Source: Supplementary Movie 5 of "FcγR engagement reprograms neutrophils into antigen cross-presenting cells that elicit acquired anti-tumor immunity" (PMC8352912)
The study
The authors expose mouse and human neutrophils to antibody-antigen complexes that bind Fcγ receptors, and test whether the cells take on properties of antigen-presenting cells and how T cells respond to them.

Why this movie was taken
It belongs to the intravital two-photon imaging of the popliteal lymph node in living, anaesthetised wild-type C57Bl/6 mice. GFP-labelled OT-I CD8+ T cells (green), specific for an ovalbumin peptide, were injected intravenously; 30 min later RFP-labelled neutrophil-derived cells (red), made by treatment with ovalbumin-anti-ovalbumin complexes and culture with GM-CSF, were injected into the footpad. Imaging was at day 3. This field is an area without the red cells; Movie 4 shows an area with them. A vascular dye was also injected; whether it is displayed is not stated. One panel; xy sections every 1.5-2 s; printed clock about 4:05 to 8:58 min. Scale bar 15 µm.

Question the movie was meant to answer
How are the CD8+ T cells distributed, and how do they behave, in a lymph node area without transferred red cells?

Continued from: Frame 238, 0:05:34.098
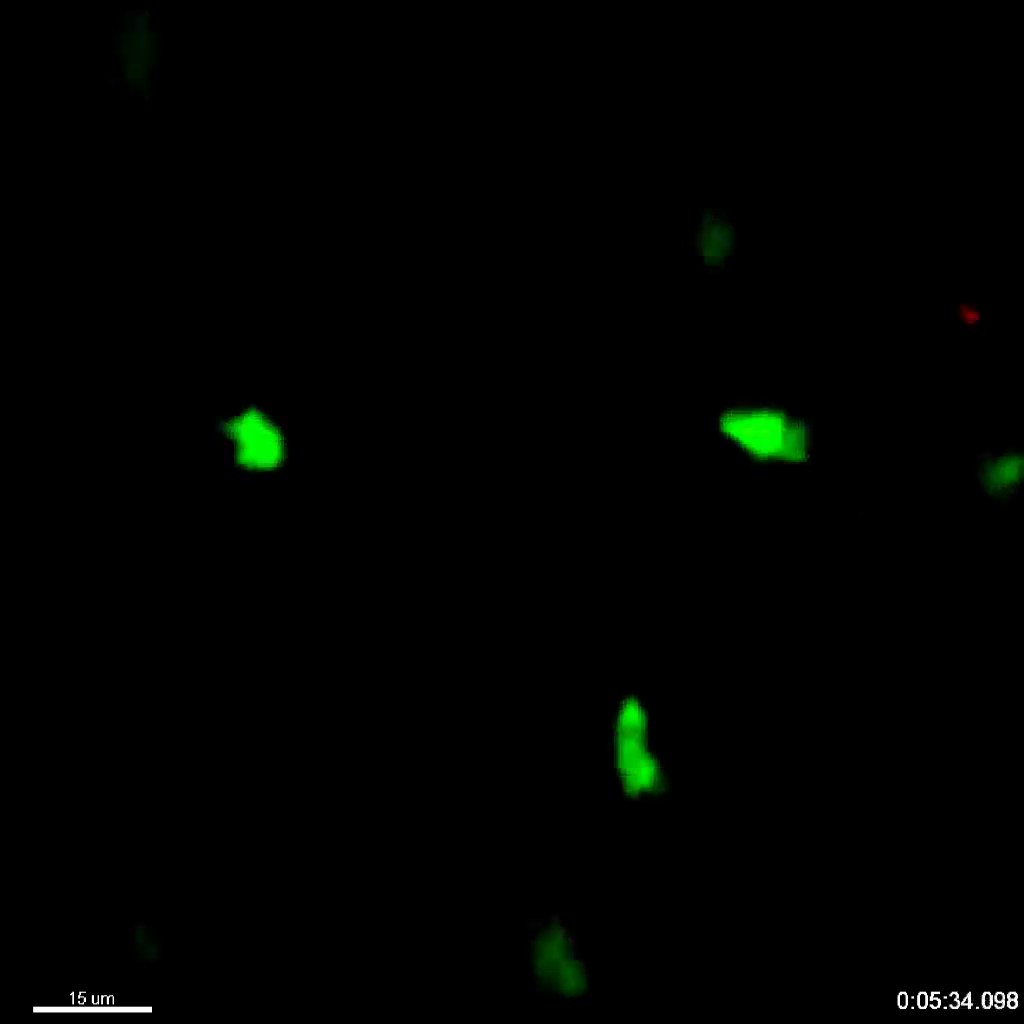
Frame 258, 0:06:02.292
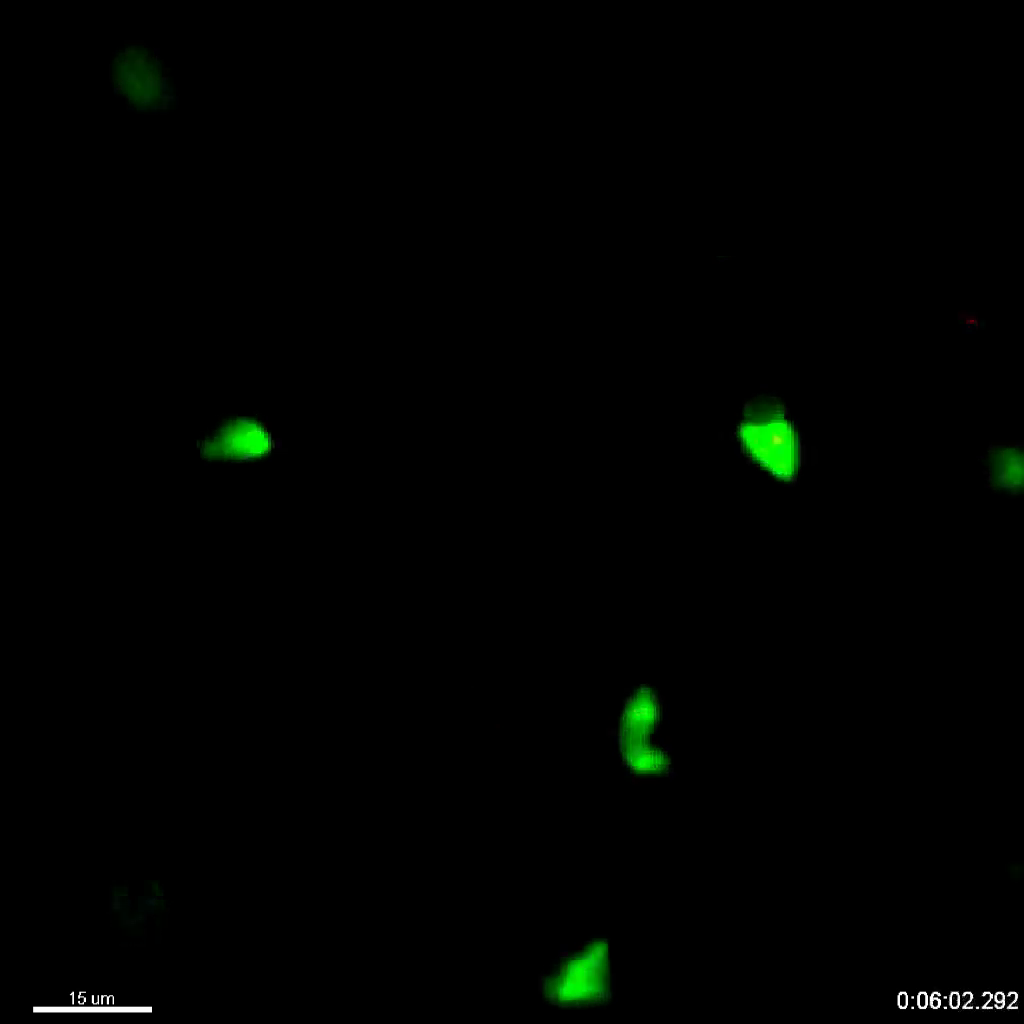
The long OT-I cell finally completes much of its crawling step. Its front keeps extending while its rear holds for nearly 20 s, stretching it to about 14 µm by 5:48. The rear then gives way between about 5:52 and 5:58, drawing in nearly 3 µm, while the front ends about 1.5 µm further on. The cell shortens to about 11 µm and bends into a crescent, probably as myosin contraction overcomes adhesion at the rear; the RFP speck shifts slightly the opposite way, so this is not simply drift.

The isolated cell first rounds up, then from about 5:52 sends a tapered extension toward the side it was last probing. That edge ends nearly 3 µm further out and the rear follows by about 1.5 µm, so this turn gives real, if small, progress.

In the pair, the dim end brightens and merges, again favouring one cell; the wedge then swings round as a dim cap about 3 µm deep appears at its broad end, perhaps a protrusion or another cell rising into the plane. The newcomer beyond the long cell brightens and grows a pointed front. No RFP-labelled cell body appears; one bright RFP-channel spot lasts a single frame, too brief for a cell.

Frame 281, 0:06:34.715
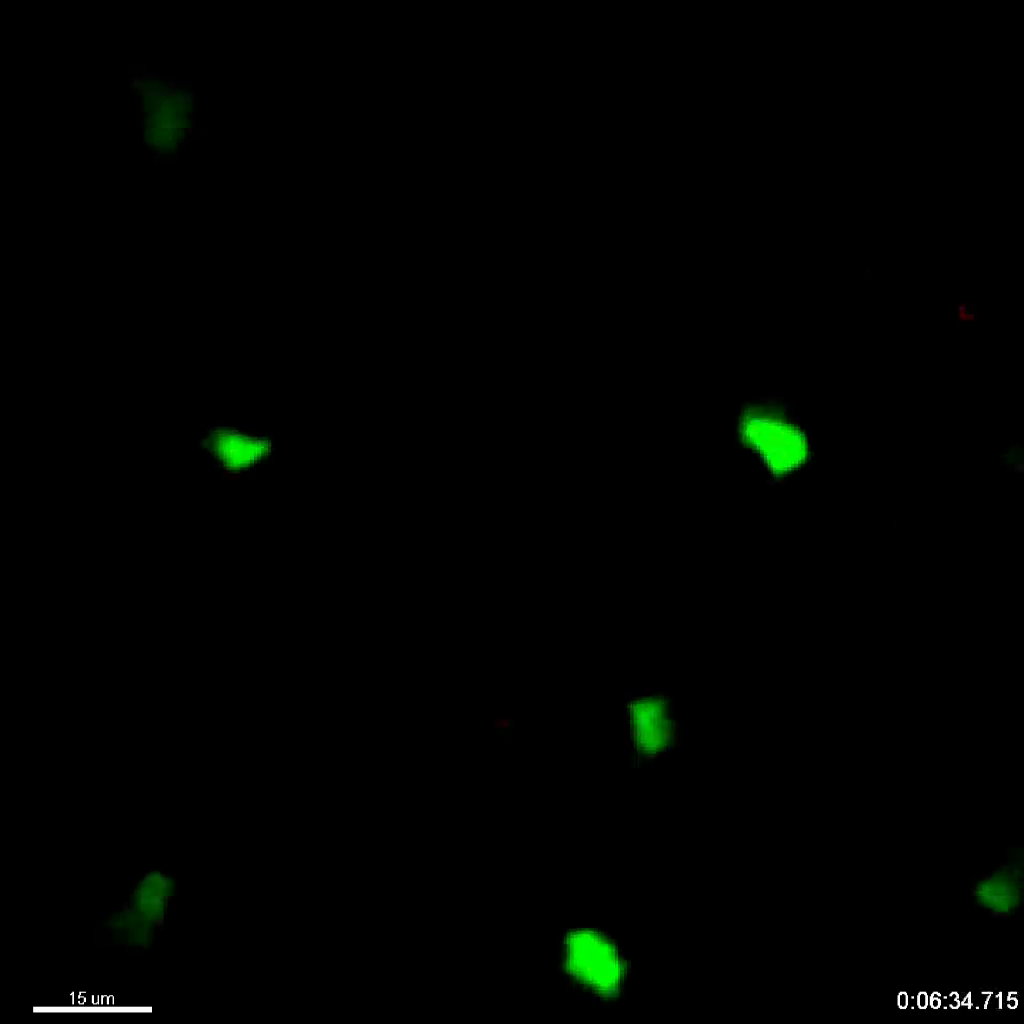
The dim corner OT-I cell, lying above the isolated cell, makes real headway at a typical crawling pace. Its body moves about 6 µm in 32 s (roughly 11 µm per minute), while an RFP speck drifts about 1 µm the other way. From about 6:13 a new front stretches it to about 12 µm; the bulk then passes forward and the rear follows by 6:32, as in amoeboid crawling, although one cell fading as another rises could mimic this.

The newcomer fills its pointed front and draws in its rear, advancing about 2 µm. The long cell contracts from about 11 to 7 µm with little net shift, probably completing rear retraction, though part may have left the plane. The isolated cell withdraws its tapered extension and sharpens its opposite end without advancing, so its last step does not continue.

In the pair, bright cytoplasm spreads as the dim cap thins, favouring a filling protrusion over a second cell. The edge cell fades while two cells brighten near the field's margins, consistent with movement in depth. Motile and near-stationary cells therefore coexist here without visible RFP-labelled cells.

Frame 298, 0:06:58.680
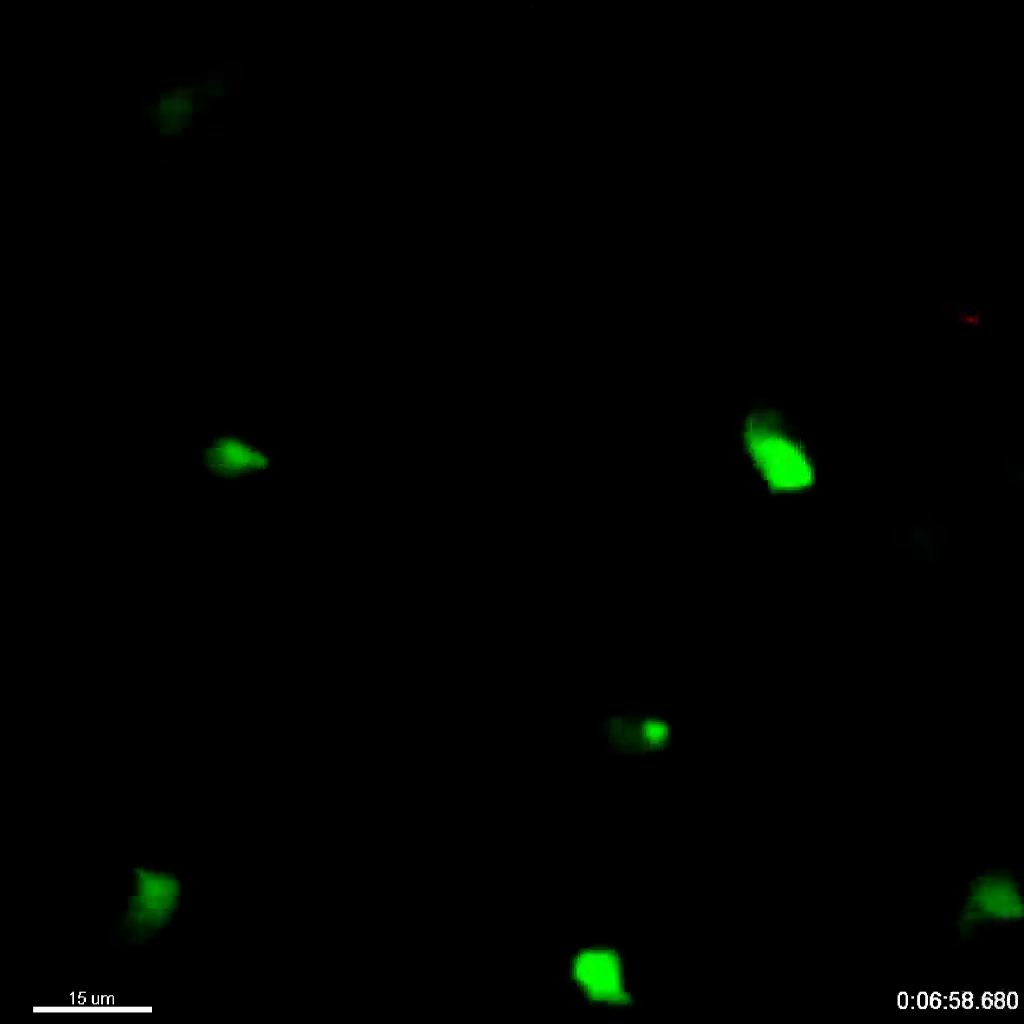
The brightest OT-I cell, which I called the touching pair, streams its cytoplasm away from its dim cap. A small spike appears at the opposite end by about 6:39 and is absorbed as that end broadens. The end gains about 2 µm, more than the RFP speck's drift, while the cap barely moves. My reading of the cap as a filling protrusion now looks wrong: it is more likely a lagging rear, or a second cell after all.

The long cell narrows to a bright knob about 3 µm wide as a dim fan swings out beside it. A thin lamella spreading from a thick rear would explain this, as would the body leaving the section. The newcomer gives up its advance: late in the interval the end it had filled draws in by nearly 2 µm and a short process appears on roughly the opposite side, so it seems to be reversing polarity rather than stepping onward.

The recently motile corner cell keeps its body in place but extends a thin, dim process 5-6 µm long, probably the first half of another crawling step. The isolated cell holds its tapered shape and only drifts. No RFP-labelled cell body appears, and no T cells gather.

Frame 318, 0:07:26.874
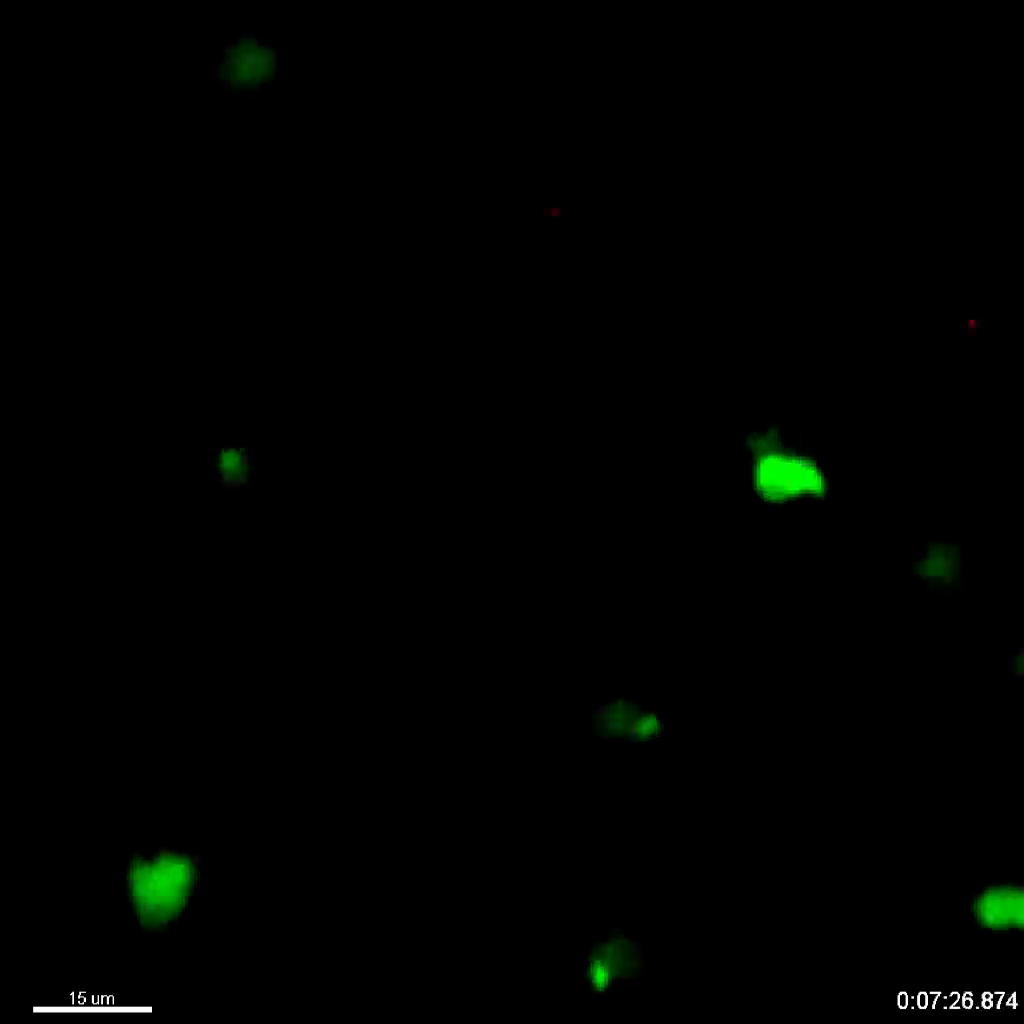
The dim corner OT-I cell above the isolated cell makes the interval's fastest crawling step. Its thin process lengthens until the cell spans about 14 µm by 7:04, as two bodies joined by a narrow neck; within a few seconds the bulk shifts into the front and the rear follows, leaving a rounded cell by 7:17. It has advanced about 11 µm, then stays nearly still. Actin-driven extension followed by myosin-driven flow probably powers this surge, though most of the shift takes only 10-15 s, so movement through the section may exaggerate it.

The brightest cell swings its long axis and pushes out a pointed front by about 1.5 µm, while its dim cap narrows and draws in by over 2 µm. That supports a lagging rear, though the sharp boundary leaves a second cell possible.

The newcomer withdraws its short new process, so the reversal is abandoned, then shrinks to a bright knob with a dim fan on its former leading side, resembling the long cell. Both could be thick rears with thin lamellae, or bodies leaving the section. The isolated cell loses its taper and dims, while others brighten near the margins, suggesting depth changes. Still, no T cells gather.

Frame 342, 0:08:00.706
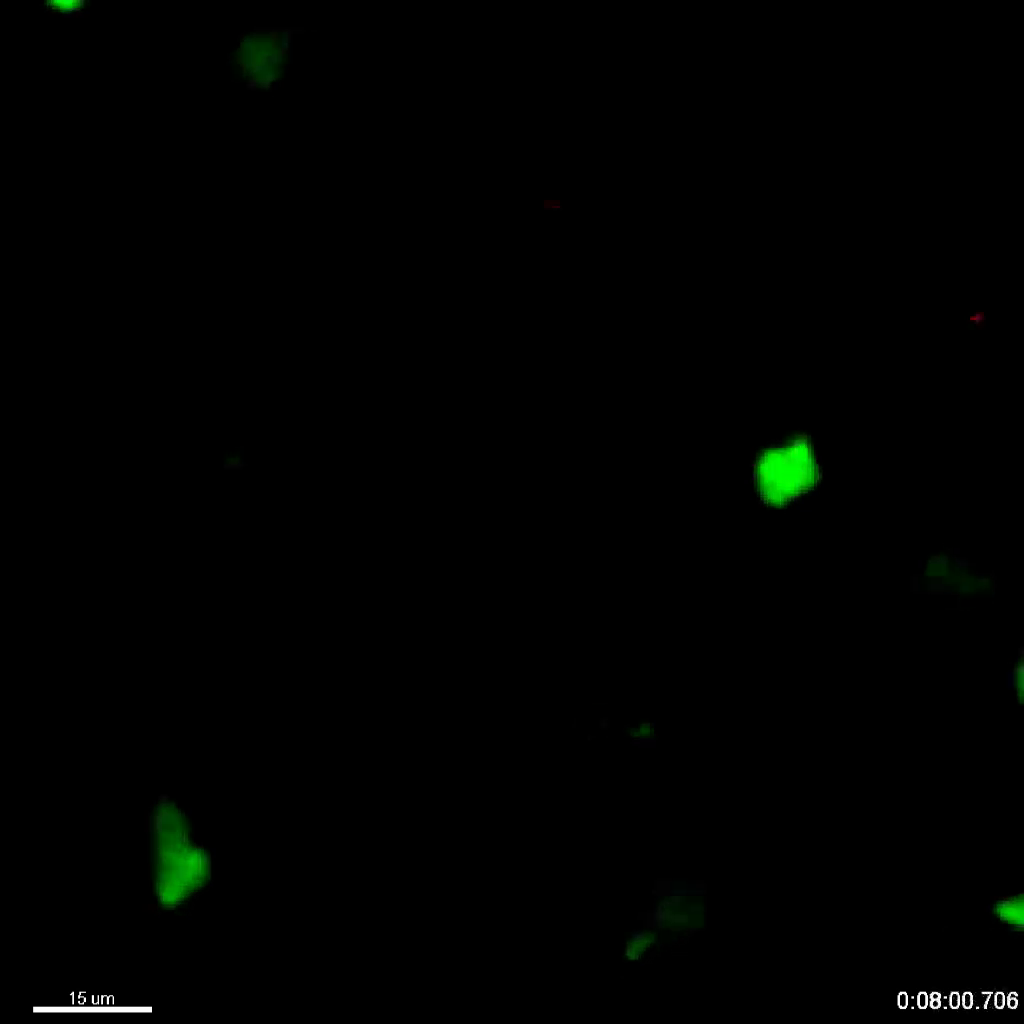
Two OT-I cells show clear polarised movement. The cell that recently brightened near the margin below the isolated cell stretches from about 10 to 13 µm: a narrow, dim front grows mainly from about 7:48 and ends over 5 µm further on beyond drift, while the thicker rear follows by only about 2 µm. Actin growth has probably outpaced rear retraction, as in the first half of a crawling step.

The newcomer travels nearly 5 µm beyond drift, its dim fan leading and its bright knob trailing. That favours a thin front pulling a thick rear, although the fan nearly disappears in between. In the long cell, by contrast, the fan vanishes and the knob fades in place, so that cell has probably left the section, as has the almost invisible isolated cell.

The brightest cell's dim cap disappears by about 7:53, probably as a lagging rear drawn in; the cell then turns compact, losing its pointed front without travelling. The dim cell beyond it sends out a thin process from about 7:50. T cells still exchange at the field's margins, and none gather.

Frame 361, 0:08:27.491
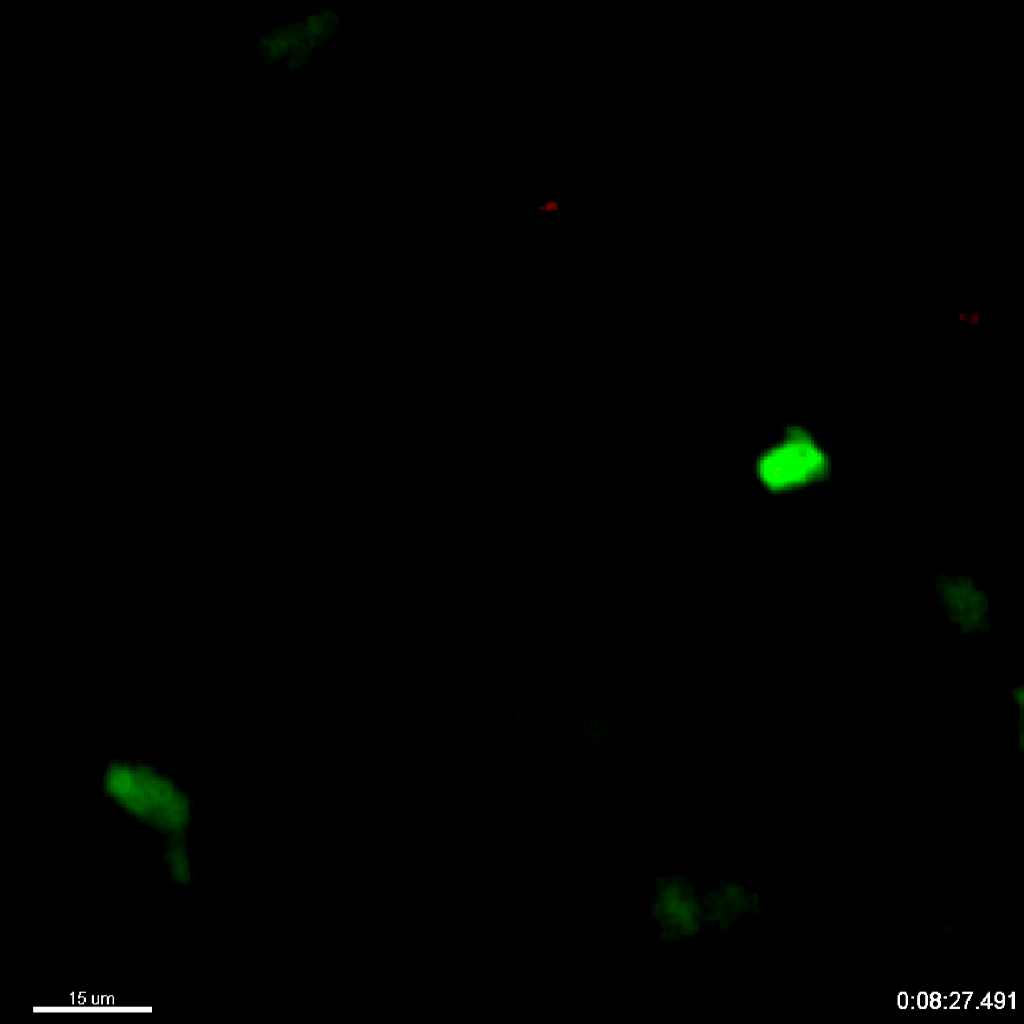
The OT-I cell that had stretched near the margin now completes most of its crawling step and turns. Its front first broadens while the bright rear holds; by about 8:19 the front bends sideways and the rear thins. By 8:27 the cell spans about 17 µm, the brightest cytoplasm lies at the leading edge and a narrow tail trails. The body has gained about 8 µm in 27 s, against less than 1 µm of RFP-speck drift. This supports front extension followed by contraction-driven forward flow, and the tail looks like a uropod.

The dim cell beyond the brightest one, near the opposite margin, moves its bulk about 5 µm into the process it had already put out, another extend-then-follow step. The dim corner cell stretches out again, toward the field's edge, and fades. The newcomer's knob fades as its fan fills, again fitting a withdrawn rear; the faint patch ahead, about 7 µm away, could be a new front or another cell.

The brightest cell flattens and slowly raises a small dim protrusion but moves only 1-2 µm. Fast and near-stationary T cells still coexist without gathering, and no RFP-labelled cell body appears.

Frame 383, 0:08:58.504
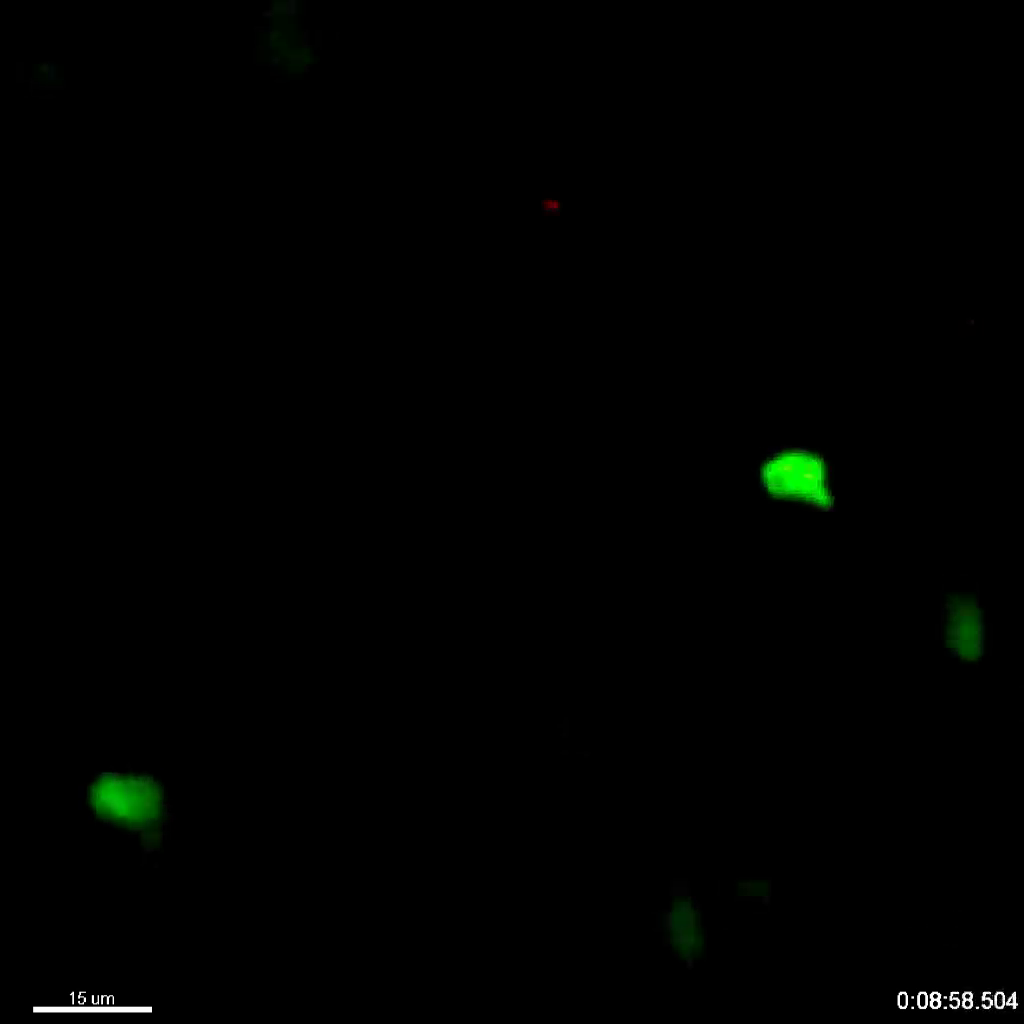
The brightest OT-I cell changes polarity again without going anywhere. Its dim protrusion draws in until the outline is smooth at about 8:48; a corner then sharpens on roughly the opposite side and grows into a tapered process about 2 µm long by 8:58. The body shifts only about 1.5 µm, so local actin growth is probably still probing rather than driving travel.

The cell with the tail completes its step: the tail fades within about 10 s, leaving a dim stub, as the front gains about 2 µm and the cell shortens from about 17 to 10 µm. Myosin-driven retraction fits, though the tail may partly have left the plane. The dim cell beyond the brightest one narrows and advances about 3 µm.

The newcomer and the faint patch separate from about 7 to 10 µm, making a second cell likelier than a new front. Throughout, OT-I cells stay sparse, some crawling and some turning in place, without gathering or visible RFP-labelled cells.

